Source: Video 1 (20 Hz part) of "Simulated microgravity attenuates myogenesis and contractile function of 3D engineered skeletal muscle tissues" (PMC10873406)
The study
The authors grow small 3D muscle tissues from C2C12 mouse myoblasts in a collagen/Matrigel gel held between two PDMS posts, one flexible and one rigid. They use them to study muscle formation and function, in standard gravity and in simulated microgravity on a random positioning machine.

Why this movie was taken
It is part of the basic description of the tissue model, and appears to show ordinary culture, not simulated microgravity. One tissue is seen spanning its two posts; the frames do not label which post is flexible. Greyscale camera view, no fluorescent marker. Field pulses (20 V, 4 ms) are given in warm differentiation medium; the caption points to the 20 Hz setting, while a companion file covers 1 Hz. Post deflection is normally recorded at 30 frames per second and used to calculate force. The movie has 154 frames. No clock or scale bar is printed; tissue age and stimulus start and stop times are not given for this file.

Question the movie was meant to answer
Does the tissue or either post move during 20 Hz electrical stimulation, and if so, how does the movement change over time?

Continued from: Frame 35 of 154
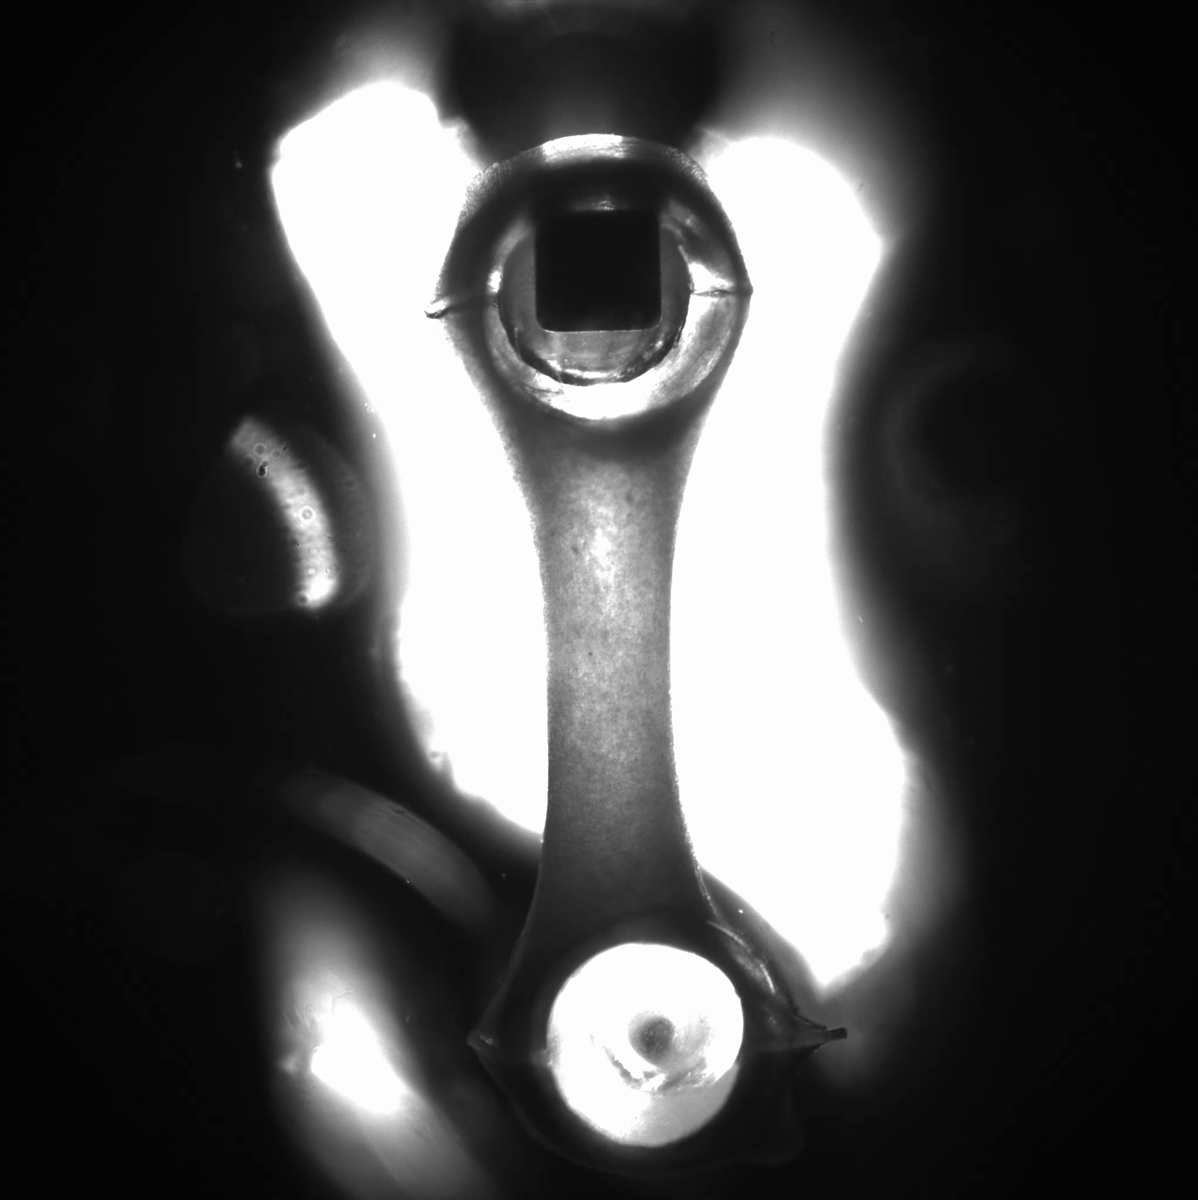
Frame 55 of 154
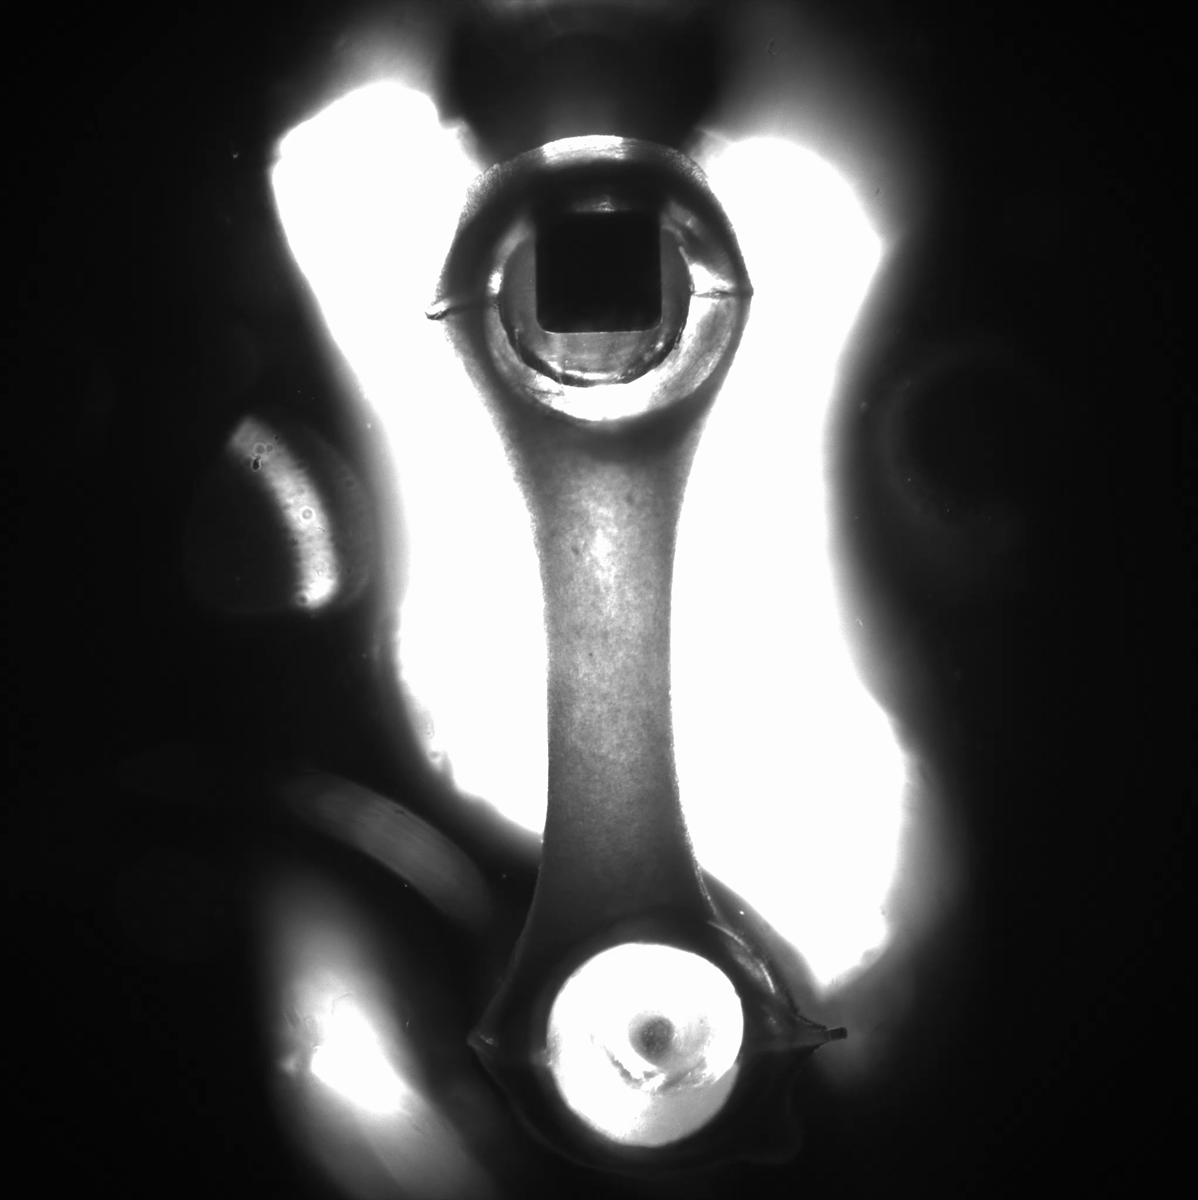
The muscle keeps its contraction fused and shows no sign of tiring. The flexible post stays bent throughout, creeping inward by at most a few tenths of a percent of the spacing, barely above what can be measured. The rigid post, both collars and the specks in the strap hold their places, so no stretch of tissue is visibly giving way while another shortens.

At 30 frames per second this adds about 670 ms, or 13 pulses, bringing the hold to roughly one second. Pulses are probably still arriving, since myotubes left unstimulated would be expected to clear calcium into the sarcoplasmic reticulum and let the post recoil. Without that recoil, calcium release and ATP supply appear to be keeping pace with cross-bridge cycling. Any slight creep could be a small further rise in force or slow yielding of the gel and PDMS; the frames cannot separate these.

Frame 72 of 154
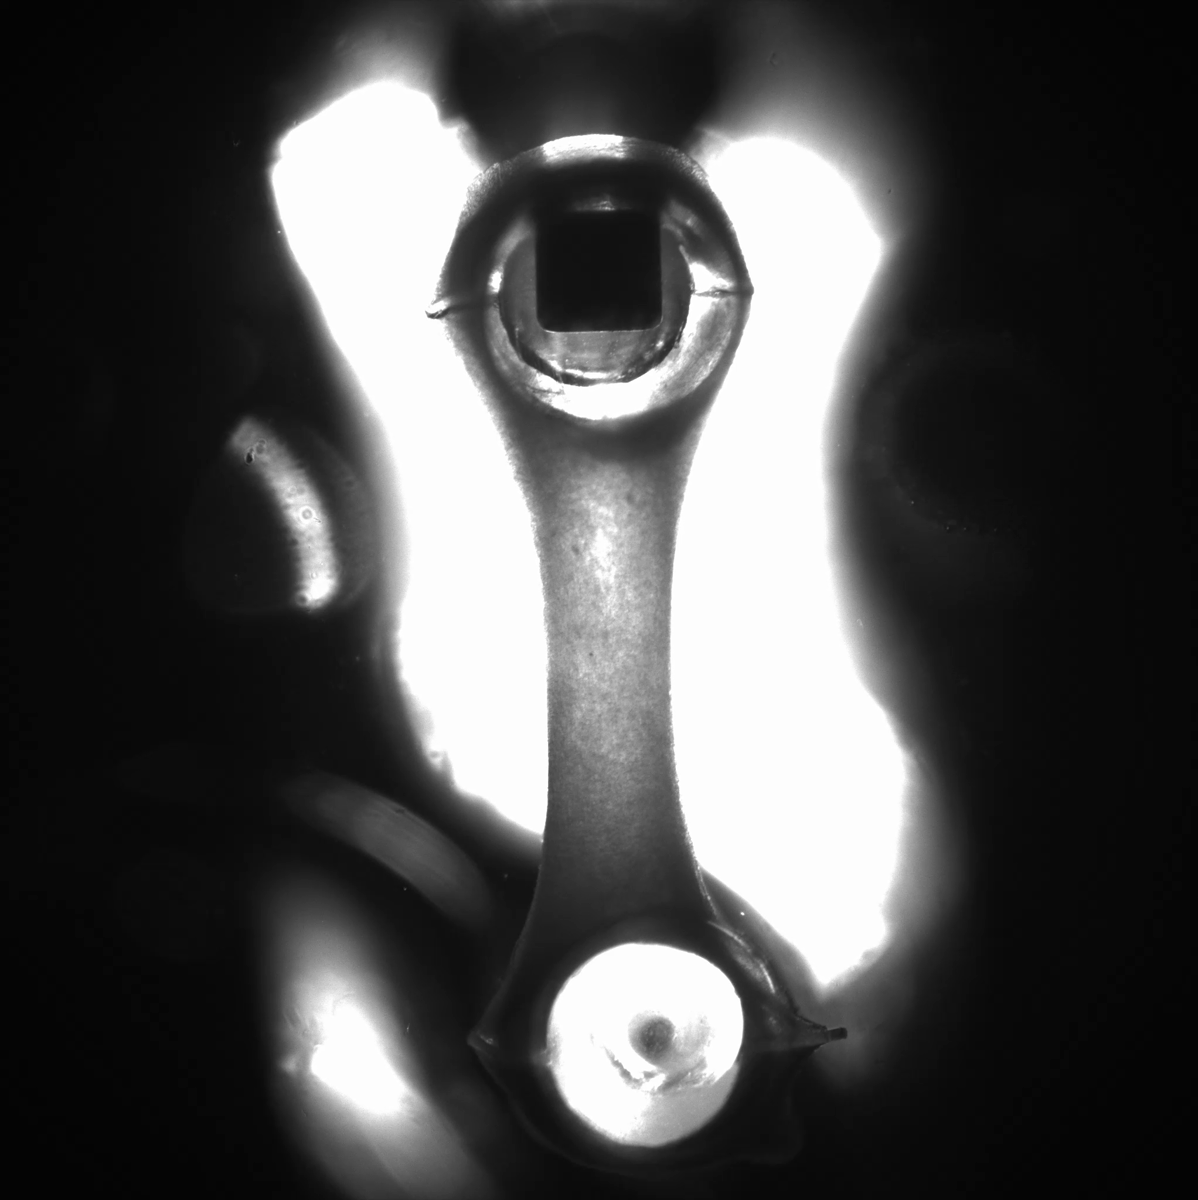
The muscle is still holding its fused contraction, with only a trace of fading. The flexible post eases outward by about 0.1% of the spacing, 1–2% of the contraction, and the rigid post eases back in proportion, so the small loss probably lies in the tissue's pull rather than in one yielding post. Both collars and the specks in the strap otherwise hold. The slight inward creep suspected earlier has not continued, so force and post recoil are close to balance.

At 30 frames per second this adds about 570 ms, or 11 pulses, and extends the hold to roughly 1.5 s. Small bright specks come and go beside a rounded dark structure flanking the tissue. If that structure is an electrode, they may be gas bubbles from electrolysis, which would fit pulses still being delivered, but drifting debris could look the same. Continued excitation probably keeps calcium high in the myotubes, with calcium release, reuptake and ATP supply still almost adequate for this load.

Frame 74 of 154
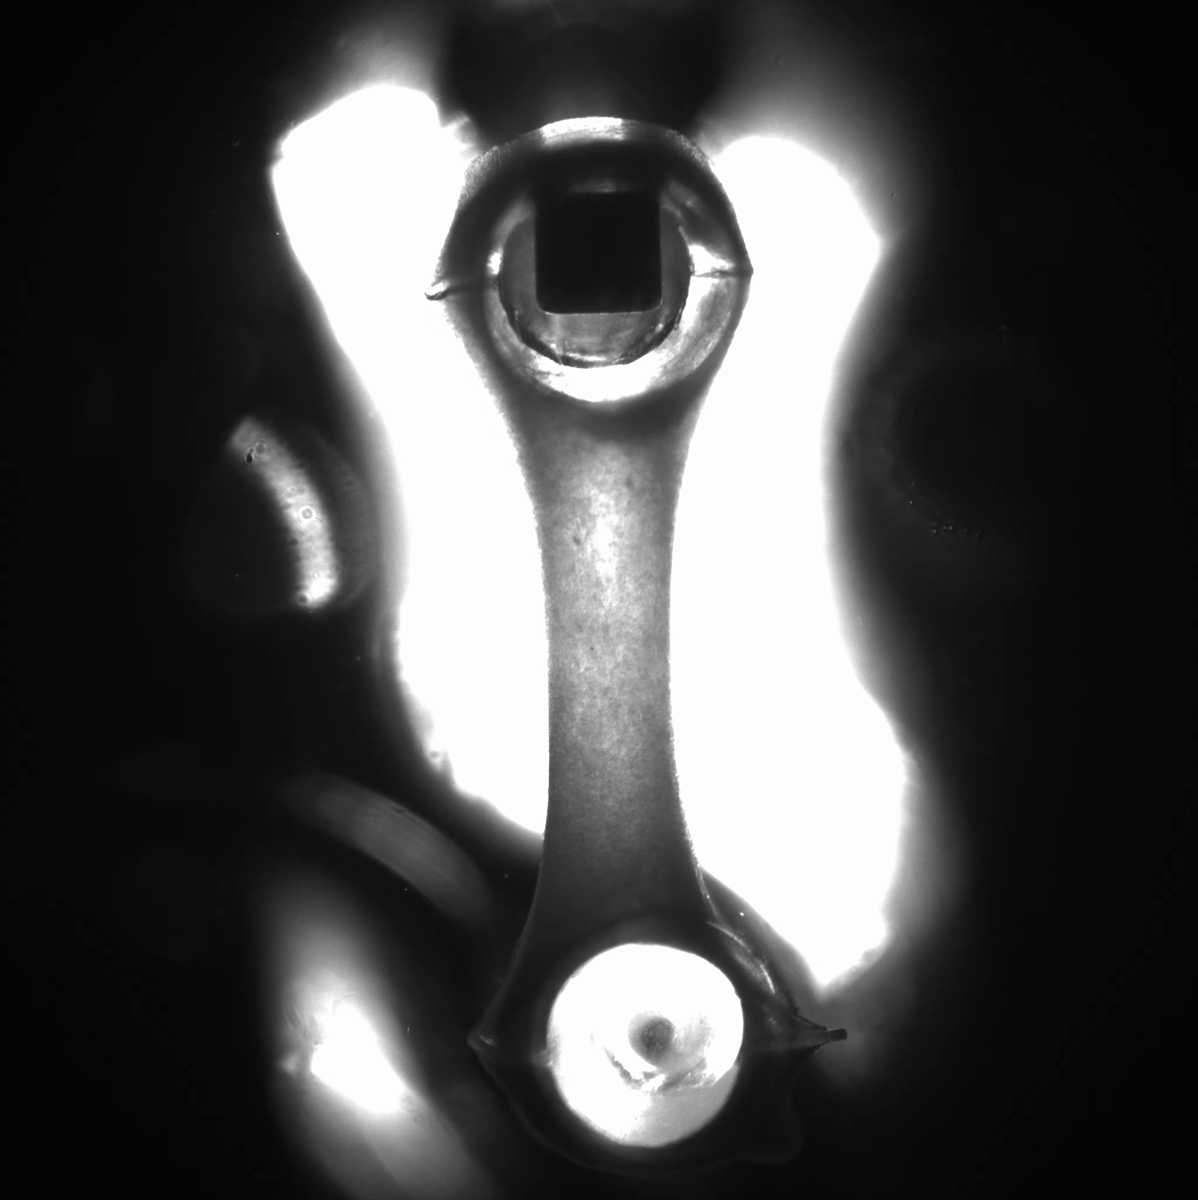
The muscle has begun to relax, and the flexible post's elastic recoil is stretching it back out. The post moves outward in both new frames, the second step almost twice the first, widening the spacing by roughly 2% and undoing about a third of the contraction. The rigid post's tiny inward lean also eases, as a falling pull on both anchors would allow. The collar travels with its post and the specks follow by about half as much, so the tissue is lengthening along its length rather than slipping or tearing.

Pulses have probably just stopped. If the file runs at 30 frames per second, these 67 ms would hold at least one 20 Hz pulse, yet no inward step interrupts the release. Fatigue would more likely cause a gradual sag than this abrupt end to a nearly flat plateau. With no new calcium release, SERCA pumps are presumably returning calcium to the sarcoplasmic reticulum, and cross-bridges detach faster than they re-form. The quickening recoil fits that fall in force. It also strengthens the view that continuing pulses sustained the plateau.

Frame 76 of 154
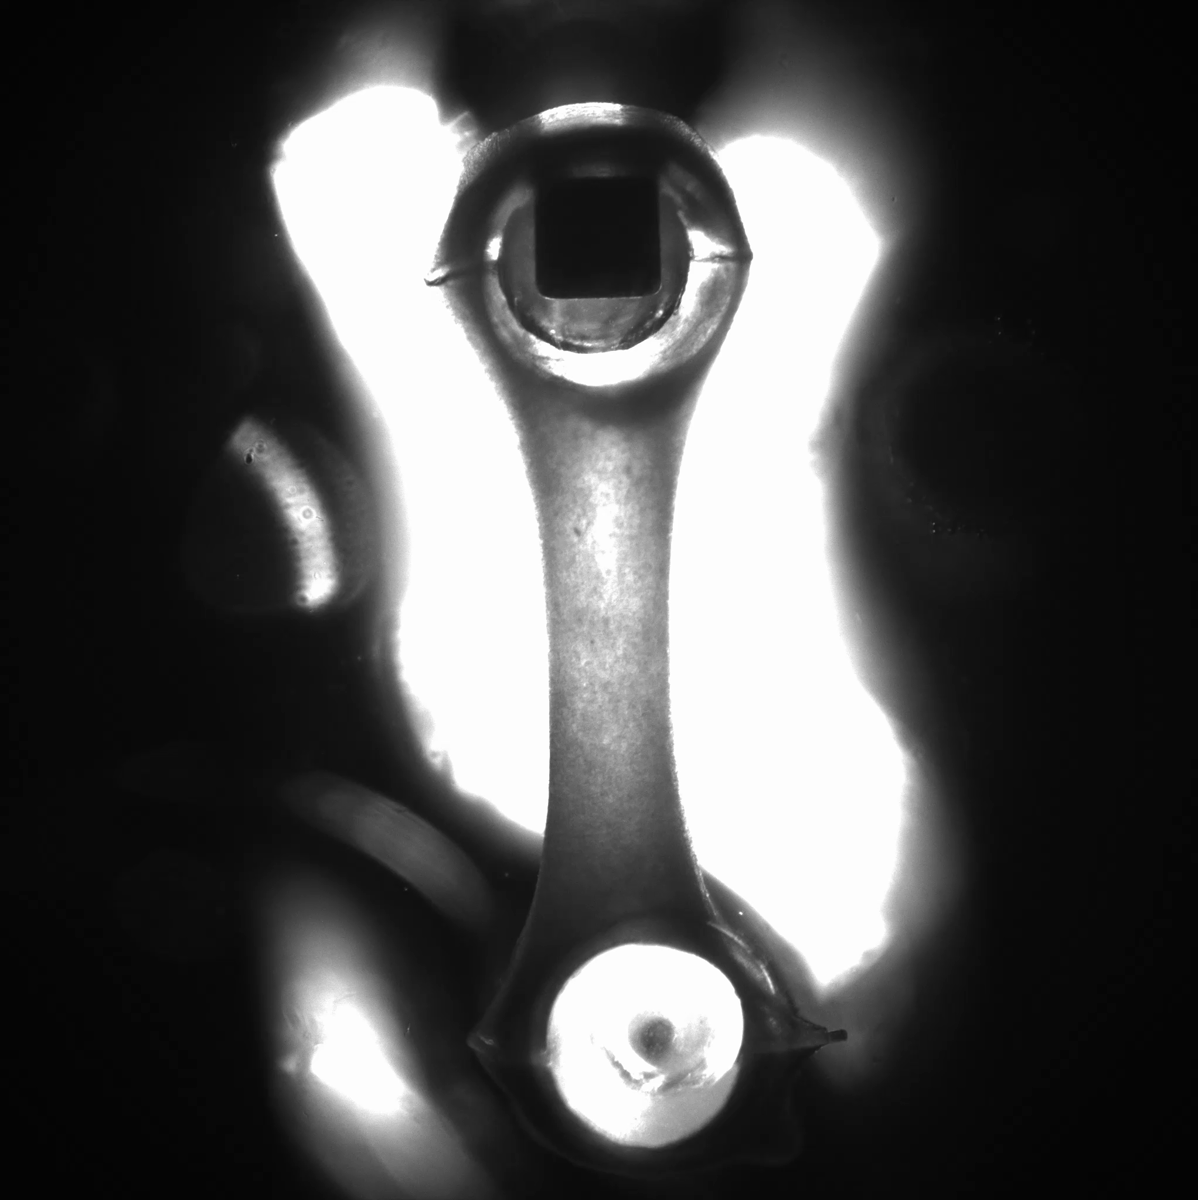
The muscle keeps relaxing, but the flexible post's recoil is now slowing. The post moves outward in both frames, first by about 1% of the spacing and then a little less, both smaller than the largest release step before. Roughly 60% of the contraction has now been undone. The rigid post is still, the collar moves with its flexible post, and the speck follows by about two-thirds as much, so the whole strap is lengthening.

At 30 frames per second, about 130 ms of release has now passed without an inward step, which strengthens the view that effective stimulation has stopped. SERCA is probably still clearing calcium and cross-bridges detaching, while the straightening post loses the elastic force that drives the stretch; drag from gel and medium may add to the slowing. Bright specks remain beside the flanking structure during relaxation, so they are weaker evidence of ongoing pulses than I suggested earlier.

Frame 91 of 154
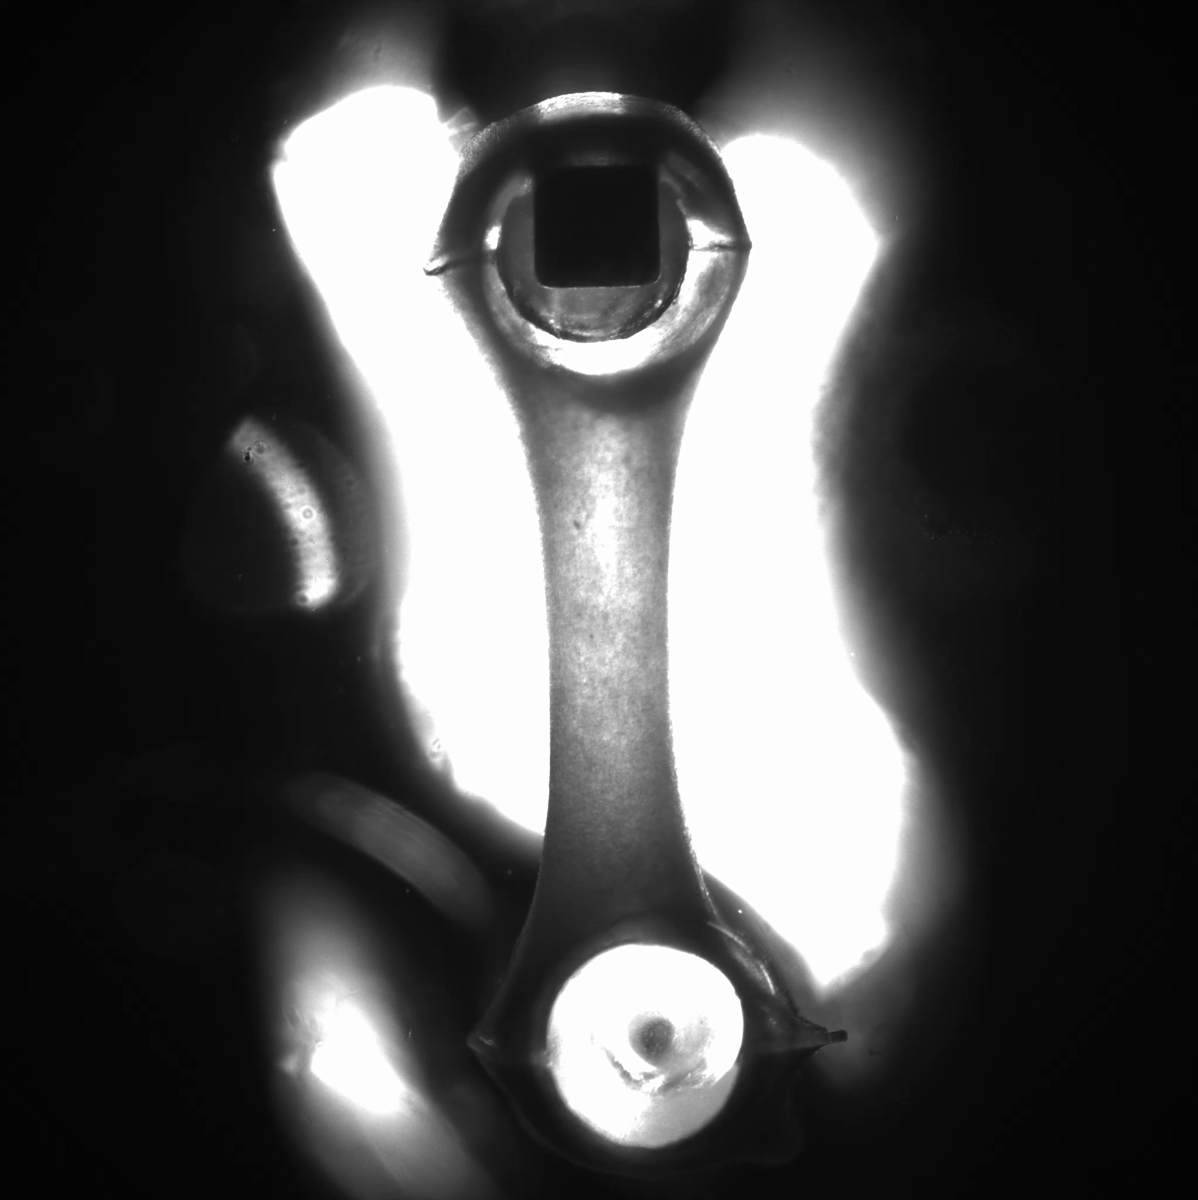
The muscle has finished its fast relaxation and is now creeping back toward its resting length, but near the end of the interval it makes one small twitch. The flexible post moves outward by a little over 1% of the spacing, most of it within about three frames, leaving about 84% of the contraction undone. The speck follows by about two-thirds as much, so the strap is lengthening as a whole.

Around frame 86 the post is then drawn inward again by a little under 0.1% of the spacing, and sideways by slightly more, before easing back over about four frames. The rigid post leans very slightly the other way, toward the tissue, which points to a pull from within the strap rather than flow in the medium. Being so small and off-axis, it could come from a few myotubes on one side of the strap.

At 30 frames per second this interval has room for 10 pulses at 20 Hz, yet no sustained pull returns, so the train has very probably ended; whether this twitch is spontaneous or a late effect of the train is unclear. The slow recovery could be a few lingering cross-bridges or viscoelastic recovery of the gel and PDMS; the frames cannot separate these.

